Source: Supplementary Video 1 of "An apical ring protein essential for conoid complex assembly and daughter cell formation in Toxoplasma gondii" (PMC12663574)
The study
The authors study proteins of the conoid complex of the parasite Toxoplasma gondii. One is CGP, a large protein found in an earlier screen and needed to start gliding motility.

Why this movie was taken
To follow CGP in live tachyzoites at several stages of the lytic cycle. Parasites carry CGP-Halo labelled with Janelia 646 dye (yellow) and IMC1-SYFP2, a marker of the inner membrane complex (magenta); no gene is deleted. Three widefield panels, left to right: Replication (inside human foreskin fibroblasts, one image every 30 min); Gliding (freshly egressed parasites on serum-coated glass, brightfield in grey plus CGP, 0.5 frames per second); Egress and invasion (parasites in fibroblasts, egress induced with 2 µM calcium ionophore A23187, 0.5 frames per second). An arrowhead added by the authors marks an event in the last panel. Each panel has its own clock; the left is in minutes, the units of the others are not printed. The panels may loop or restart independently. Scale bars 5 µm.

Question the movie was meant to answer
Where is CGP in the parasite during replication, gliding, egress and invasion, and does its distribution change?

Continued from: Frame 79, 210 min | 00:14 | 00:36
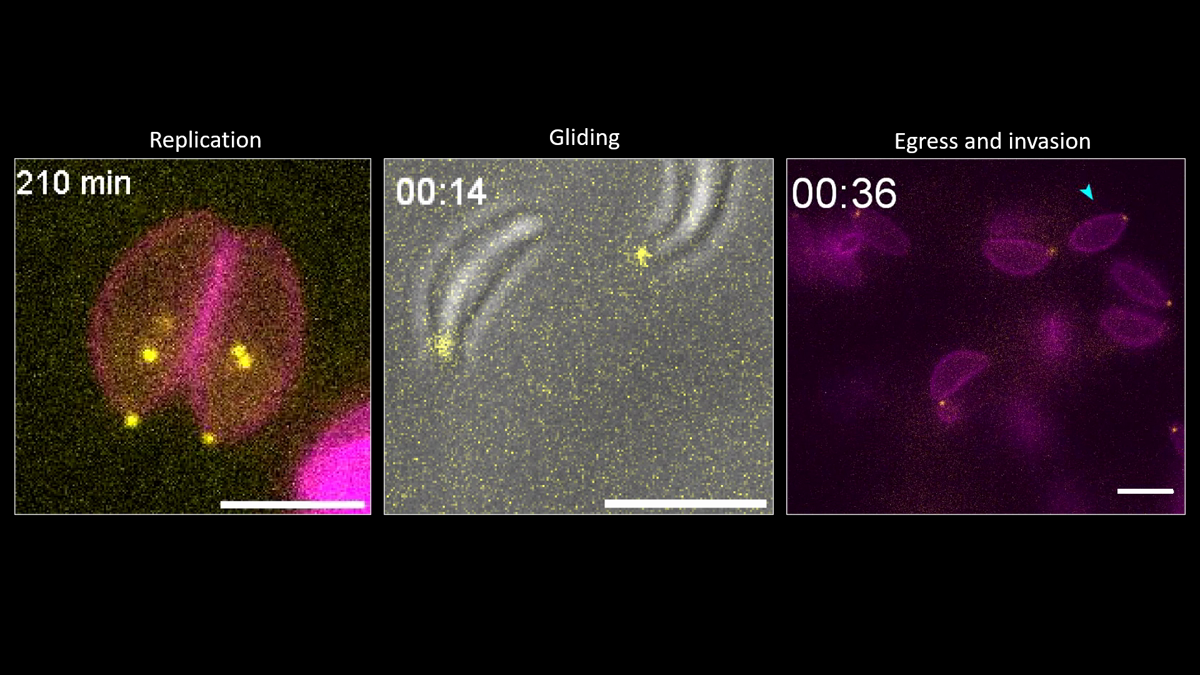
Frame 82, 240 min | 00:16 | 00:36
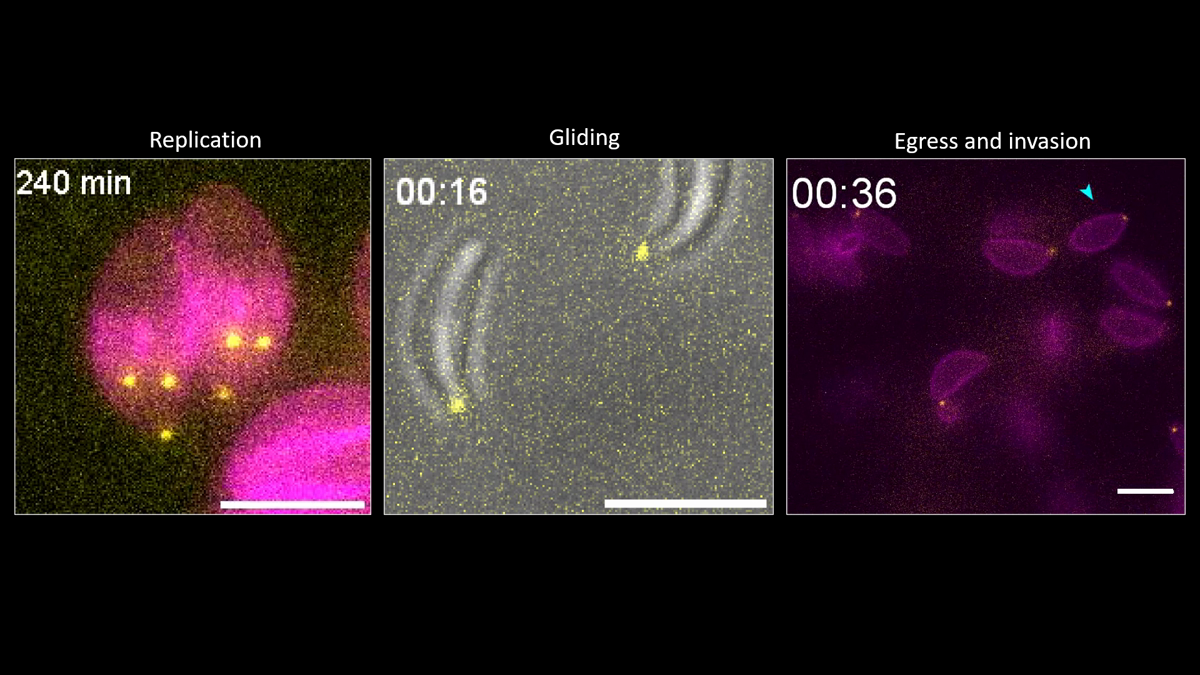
Both mothers in the left vacuole are now building daughter buds. IMC1, until now confined to the mothers' outlines, rises strongly inside each one, with brighter patches just basal to the CGP foci. This is the arrangement expected if daughter scaffolds grow rearward from CGP-marked apical complexes, although single bud outlines are unresolved and out-of-focus light contributes. Each CGP pair has separated, to about 1.1 and 1.4 µm, and now lies about 2 µm from the mother's apex, closer than before, as elongating buds would. Both mothers keep their apical CGP, one dimmer, perhaps through tilt. CGP therefore precedes visible IMC1 here.

In the lower vacuole the earlier IMC1 surge has resolved into a sharp new bright line between paler bodies, as expected where two newly formed parasites abut. That makes budding the likeliest reading of the surge, which followed the doubling of CGP foci there, although only part of this vacuole is in view.

The glider continues its arc, tip and rear each advancing about 2 µm behind a compact CGP spot, while its neighbour stays put. The invasion panel shows no new image.

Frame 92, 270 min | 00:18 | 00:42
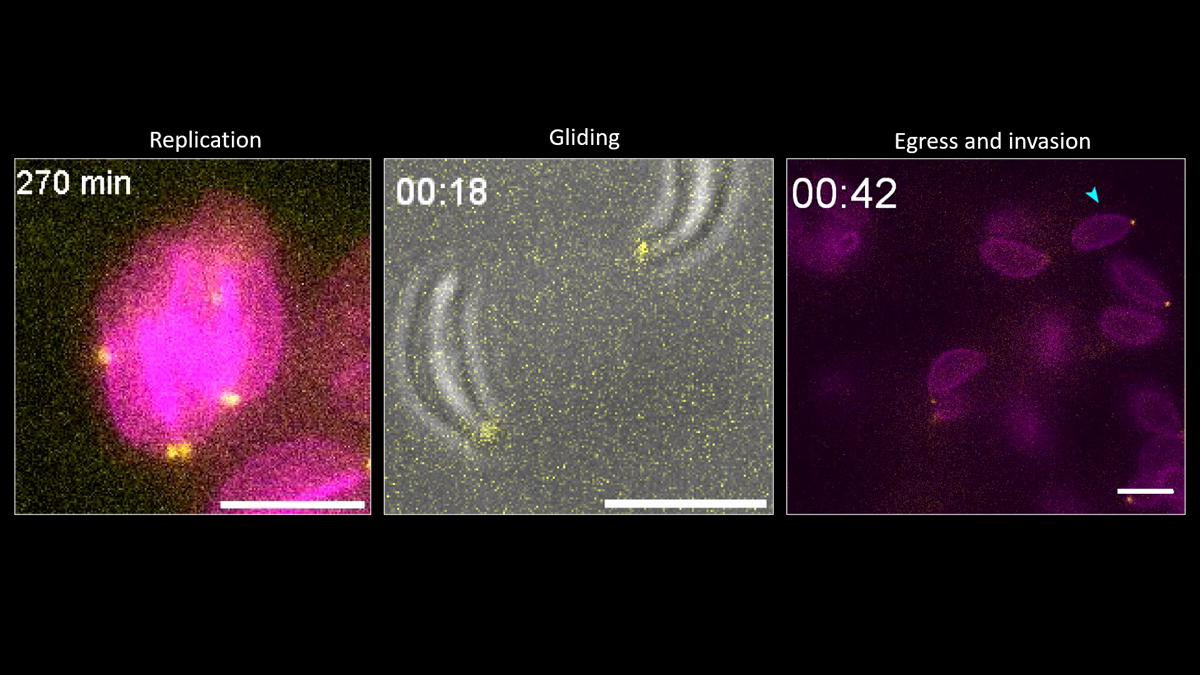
Daughter building has probably advanced to late endodyogeny. IMC1 now floods the interior of the left vacuole, while the mothers' outlines remain as a dimmer rim. This fits elongating daughter scaffolds filling their mothers, although overlapping parasites and out-of-focus light hide individual daughters. CGP no longer forms widely spaced internal pairs but sits as a doublet about 0.4 µm apart, one elongated spot that is probably a second close doublet, a spot at the far side and a faint one deeper in. Counted this way there are still six, as before: four daughter foci and two maternal ones. The two doublets lie close to where the mothers' apices were, so daughter apices have probably reached those ends, and the two single, dimmer spots could be maternal CGP pushed aside. Nothing here distinguishes old from new protein, so that assignment is a guess.

The glider slows to just over 1 µm in 2 s, still turning. Its CGP looks dimmer and broader, but so does the stationary neighbour's, suggesting focus or bleaching rather than motility-linked release.

The arrowhead-marked parasite now creeps about 0.3 µm per 2 s, half its former rate, as expected if entry is finishing. CGP stays apical.

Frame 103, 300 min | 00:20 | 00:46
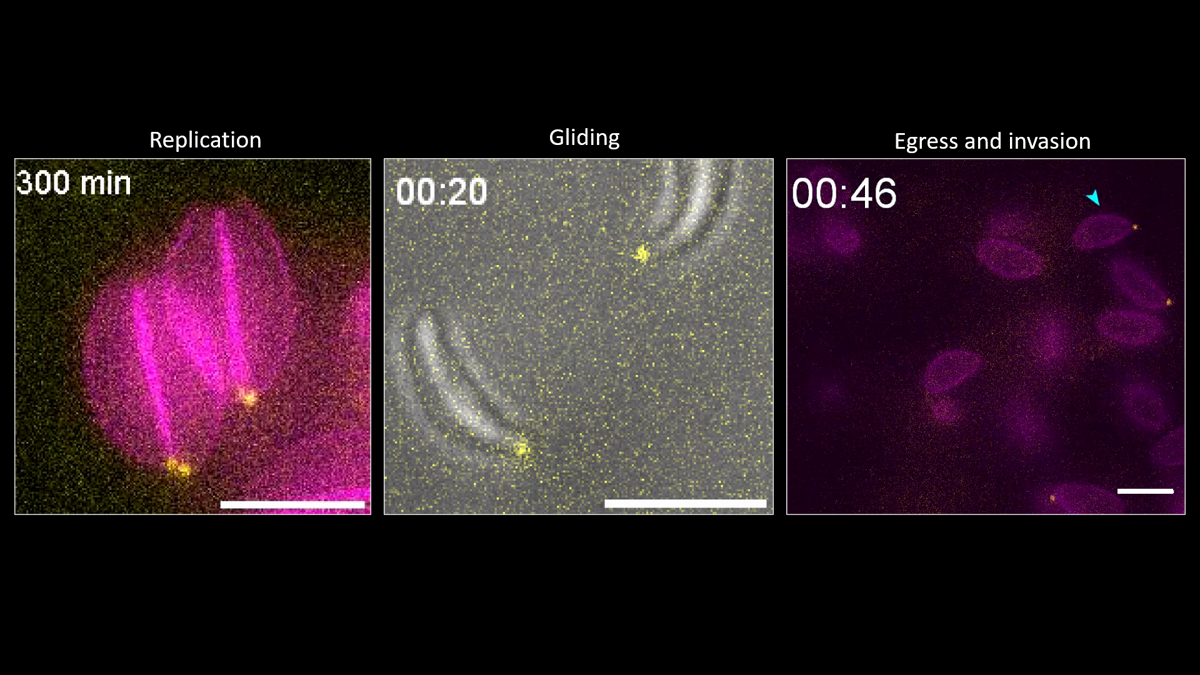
The left vacuole has completed division. Its two mothers have become two parasite pairs, each flanking a new bright IMC1 midline, with a fainter band between the pairs. The internal IMC1 mass has resolved into outlines, as expected when daughters become separate cells. CGP is gathered at matching ends: a doublet about 0.4 µm apart in one pair and a single, possibly unresolved, spot in the other. The far-side and deep spots are gone. These are probably daughter apices with maternal CGP lost as the mothers' apical complexes break down, but focus could hide some spots.

The glider advances about 1.2 µm in 2 s, still arcing. Its CGP and its neighbour's sharpen together, favouring focus over bleaching or release for the earlier dimming.

The arrowhead-marked parasite has nearly stopped, moving about 0.4 µm in 4 s with CGP still apical, compatible with completed entry. Near the field's edge another parasite travels about 6.7 µm apex-first in 4 s, its compact CGP leading, so fast motility brings no visible redistribution either.

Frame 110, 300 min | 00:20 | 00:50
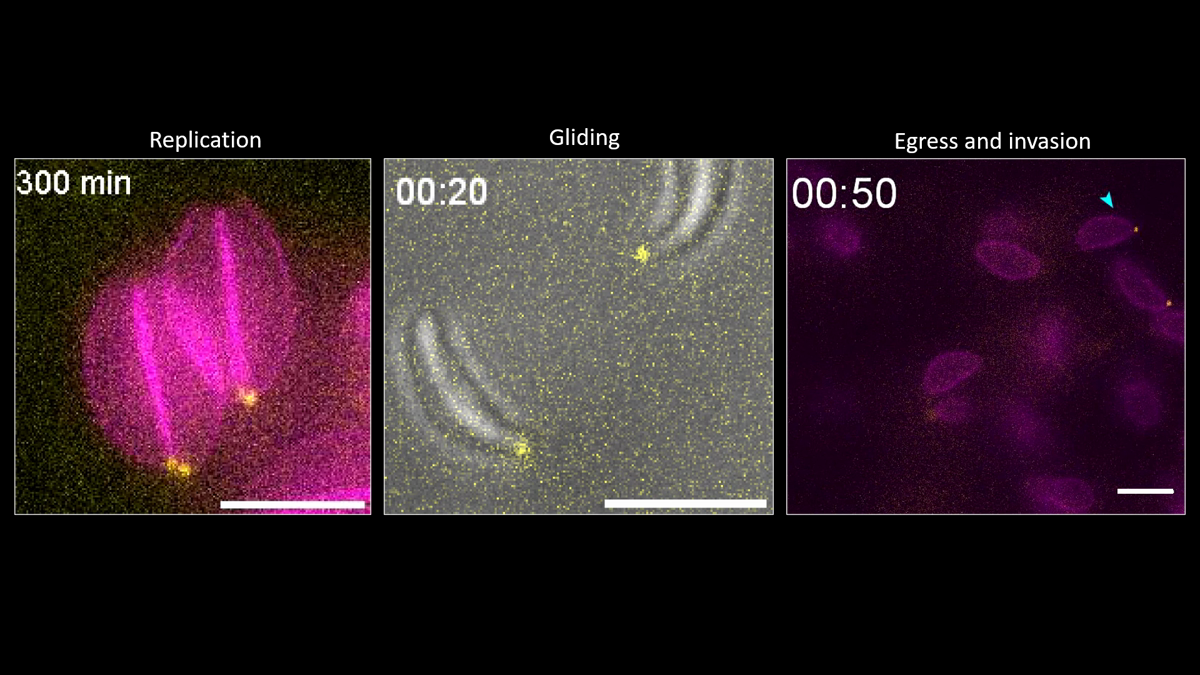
The arrowhead-marked parasite has essentially stopped: its apex shifts by no more than about 0.2 µm in 4 s and its rear by roughly 0.3 µm. After the waist that travelled down its body and its steady slowing, this fits a parasite that has finished entering and no longer needs its motor, although the stop alone would look the same in a stalled extracellular cell without a labelled host membrane. CGP remains a compact apical spot, so it neither disperses nor disappears as movement ends.

Other parasites are still motile, so the stop is not shared across the field. One advances about 2.5 µm in each 2 s step, passing the CGP-marked tip of a stationary neighbour and partly leaving the field; its own CGP is not resolved. Another keeps moving apex-first at about 1.2 µm per 2 s, while its CGP dims and vanishes as its IMC1 outline blurs, favouring defocus over release.

The replication and gliding clocks have not advanced, so those cells add nothing new.

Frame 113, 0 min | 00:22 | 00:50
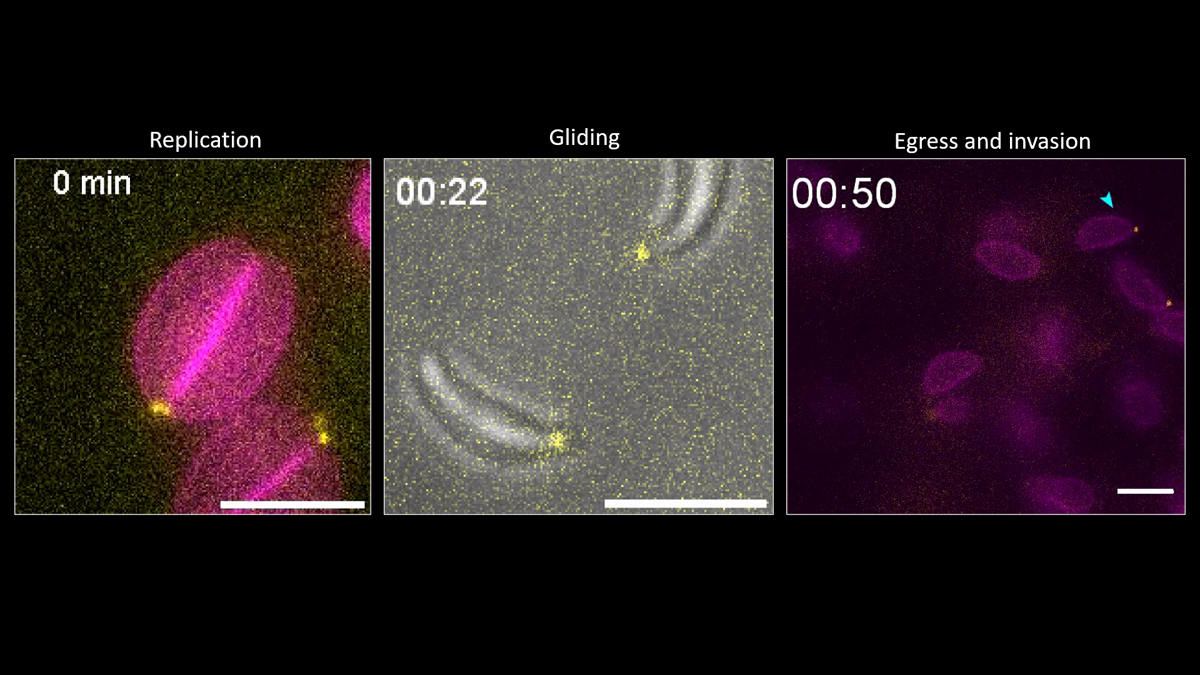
The replication panel has restarted at its first image, so the four-parasite vacuole has not reverted to two. The restart does allow the start and end of one division round to be compared directly. The original pair shares one IMC1 midline with a partly resolved CGP doublet at one end, and 300 min later each daughter pair repeats that layout, with both pairs' CGP at the same end of the vacuole. Daughters therefore seem to inherit apical-only CGP and a common polarity, as expected when endodyogeny builds daughters oriented like their mother. The internal foci were probably a passing assembly stage.

The glider is still turning toward its concave side, its tip and rear advancing about 1.1 and 1.3 µm in 2 s, similar to the last step and about half its typical earlier pace. CGP leads as a compact spot and the neighbour stays put, so the slowing brings no visible redistribution.

The invasion clock has not advanced, so the arrowhead-marked parasite's entry remains an inference.

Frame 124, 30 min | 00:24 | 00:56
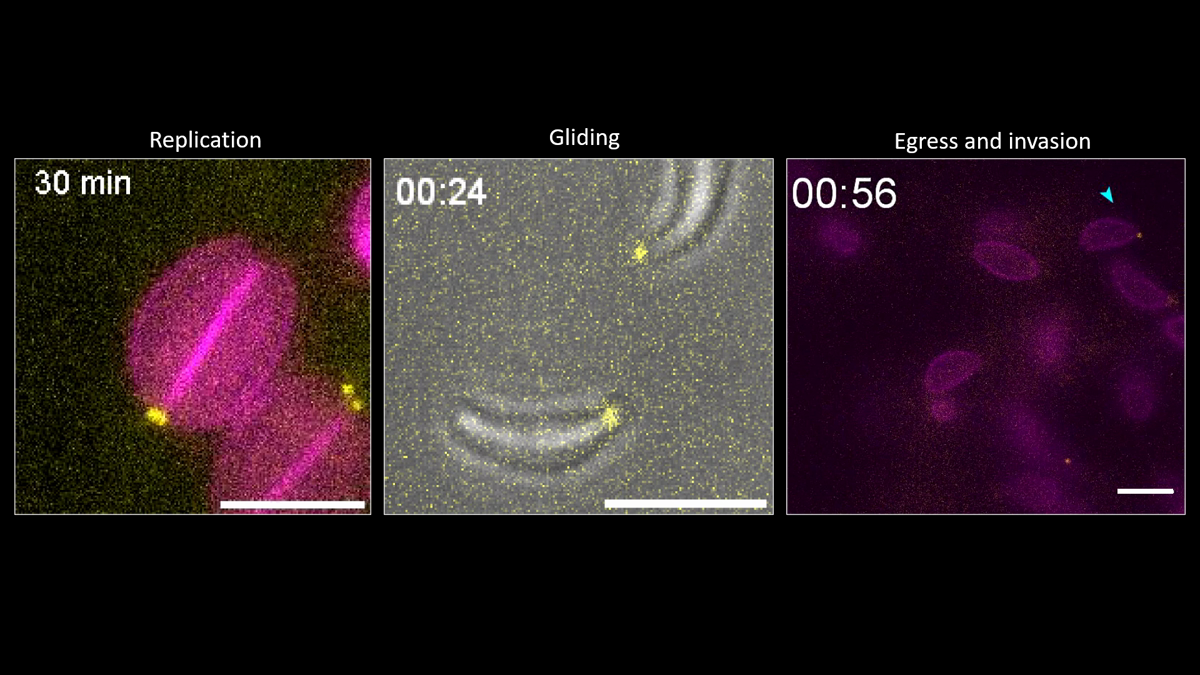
The glider has picked up speed again. Its tip advances about 1.8 µm and its rear about 2.1 µm in 2 s, up from just over 1 µm, while the body swings further round toward its concave side. The preceding slowdown was therefore a fluctuation, not the start of arrest, perhaps reflecting how adhesins engage and release the serum-coated glass. CGP leads as a compact spot, so its apical placement holds through slowing and reacceleration. The neighbour remains still.

The arrowhead-marked parasite now only creeps, its apex and rear each shifting about half a micron over 6 s, with CGP still at its tip. This again fits finished entry, without proving it. Its neighbour's CGP fades and broadens as that cell moves slightly, while a sharp CGP spot appears near blurred parasites that showed none; apices tilting through focus explain both better than loss and synthesis within seconds.

The replication panel is replaying its first interval and gives no independent evidence.

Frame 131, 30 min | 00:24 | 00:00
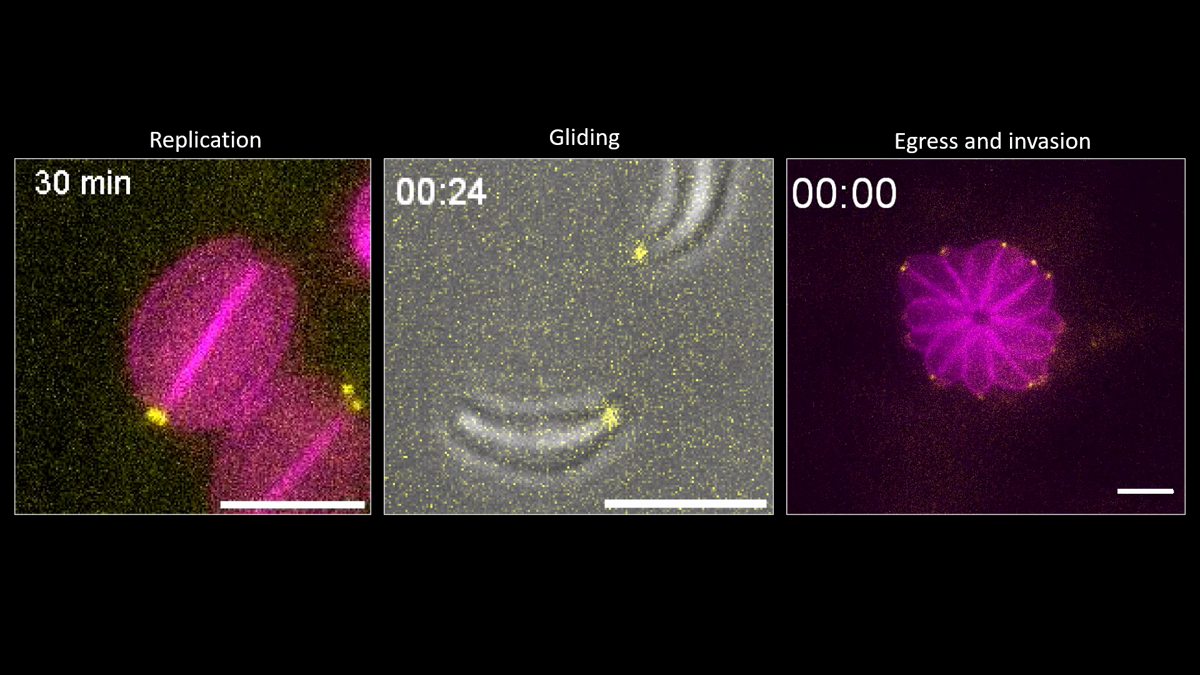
The arrowhead-marked parasite ends its recording essentially at rest, its apex shifting only about 0.2 µm in the final 2 s with CGP still a compact spot there. That fits completed entry, but the unlabelled host membrane leaves it unproven. The isolated CGP spot that had appeared near blurred parasites vanishes in the same step as the nearby IMC1 signal also softens, which again favours apices moving through focus over rapid loss of protein.

The egress panel then restarts, so the scattered cells have not reassembled into a rosette. Setting its first image against its last, CGP marks the outward apices of non-motile parasites before egress and the apex of the marked cell 58 s later, with no visible lasting redistribution in between. IMC1 is much dimmer at the end, probably from bleaching, defocus and loss of the overlap between packed parasites, so it need not mean the IMC breaks down.

The replication and gliding clocks have not advanced.

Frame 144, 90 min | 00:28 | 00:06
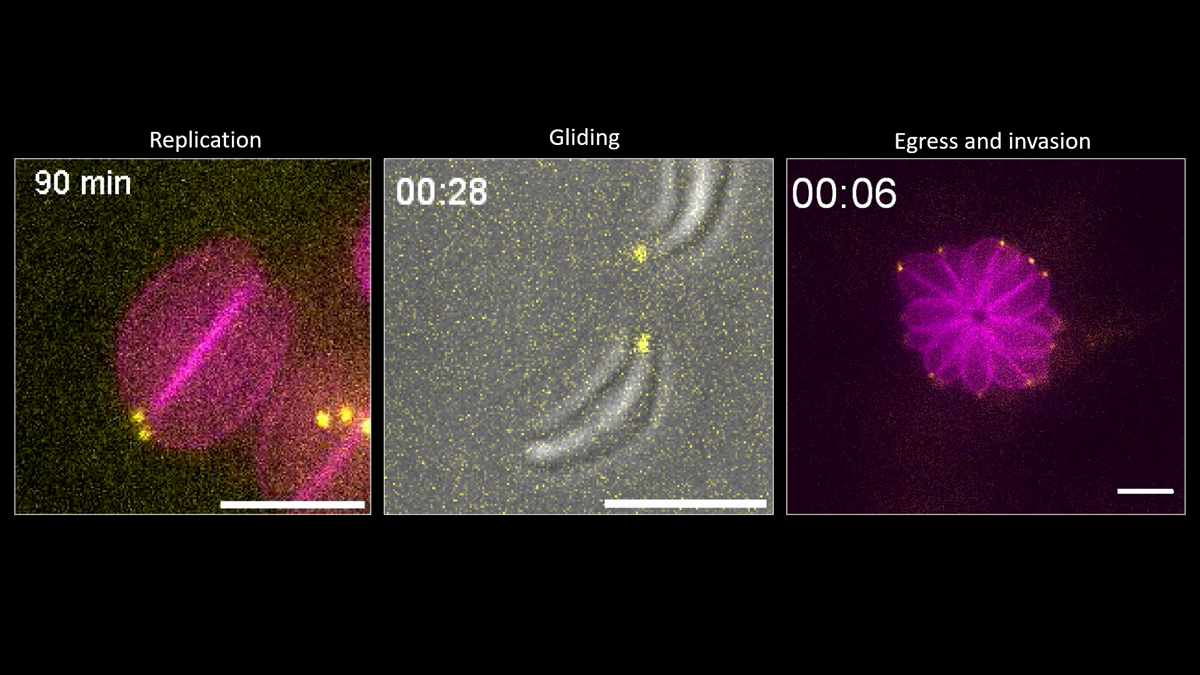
The glider is now well into a second turn. Its body axis came full circle about 21 s into the recording and has turned roughly 75° further since. Its CGP-marked apex, which passed the stationary neighbour's apex roughly 20 s ago, now curves back toward it, to within about 3 µm, after tip and rear each advance about 1.4 µm and then 1.2 µm in successive 2 s steps. Sustained turning toward the concave side supports true circular gliding. Its fixed handedness was long linked to the helical run of the subpellicular microtubules, thought to template rearward actin transport; newer work argues instead for self-organised actin flow, with circular gliding arising when one particular side of the curved cell meets the substrate (PMC11631758). This movie cannot choose between them. CGP stays at the leading tip almost all the way round, so sustained gliding does not spread it.

The other panels replay earlier images and give no independent evidence. On a second look, the lower vacuole's first internal CGP foci at 60 min each have a fainter smear beside them, supporting the reading of forming daughter pairs at different depths. The two foci at 90 min lie closer to the CGP spot at the field's edge, perhaps as buds elongate apically. The replayed rosette remains intact with CGP at its outward apices.

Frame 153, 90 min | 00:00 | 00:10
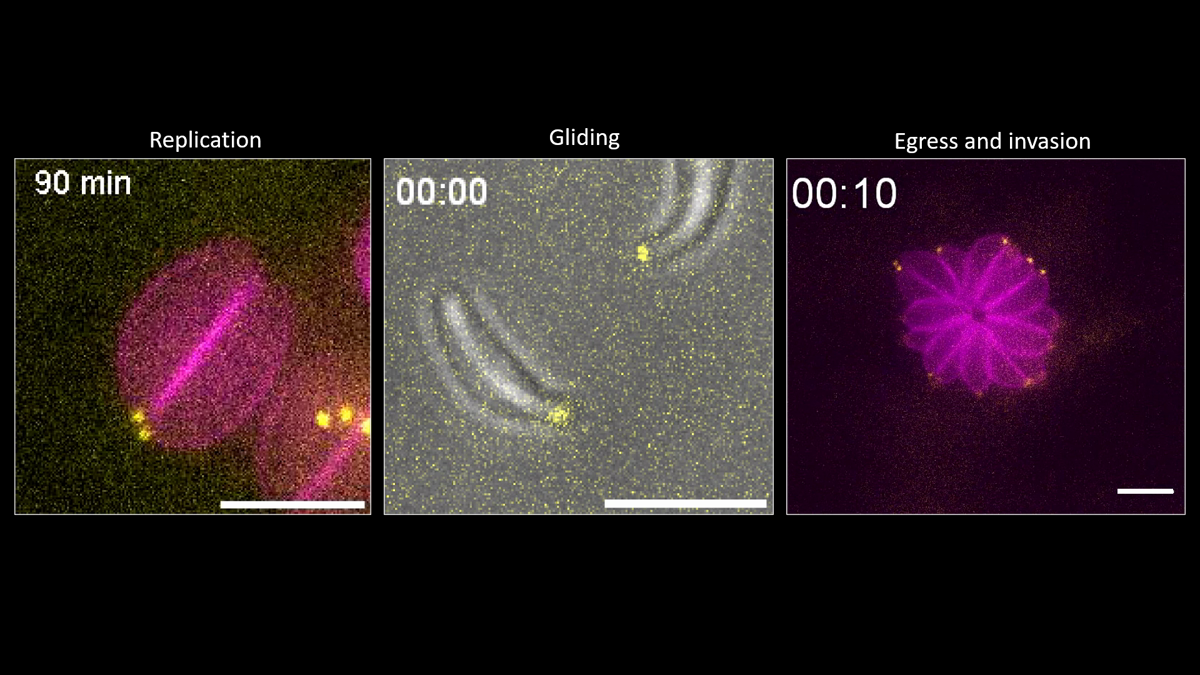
The gliding recording has ended and restarted, so the tachyzoite's apparent jump to a new place and heading is not movement. Comparing its first and last images does sum up the run. The body axis ends about 90° further round than it began. Because the parasite also passed its neighbour's apex and came most of the way back to it, it has turned roughly one and a quarter circles. Its apex covered about 25 µm in 28 s, roughly 0.9 µm/s on average but with 2 s steps ranging from about 1 to 4 µm. That is about three times the 0.3 µm/s reported for tachyzoites lacking myosin A (PMC5242020), as expected of a working actomyosin motor.

CGP occupies the leading tip at both ends of this run, if anything more compactly at the end, probably from focus. The non-gliding neighbour's CGP also stays at its apex. Sustained motility therefore neither depletes nor visibly redistributes CGP, as expected of a stable apical component.

The replication and egress panels replay earlier images and add no independent evidence.

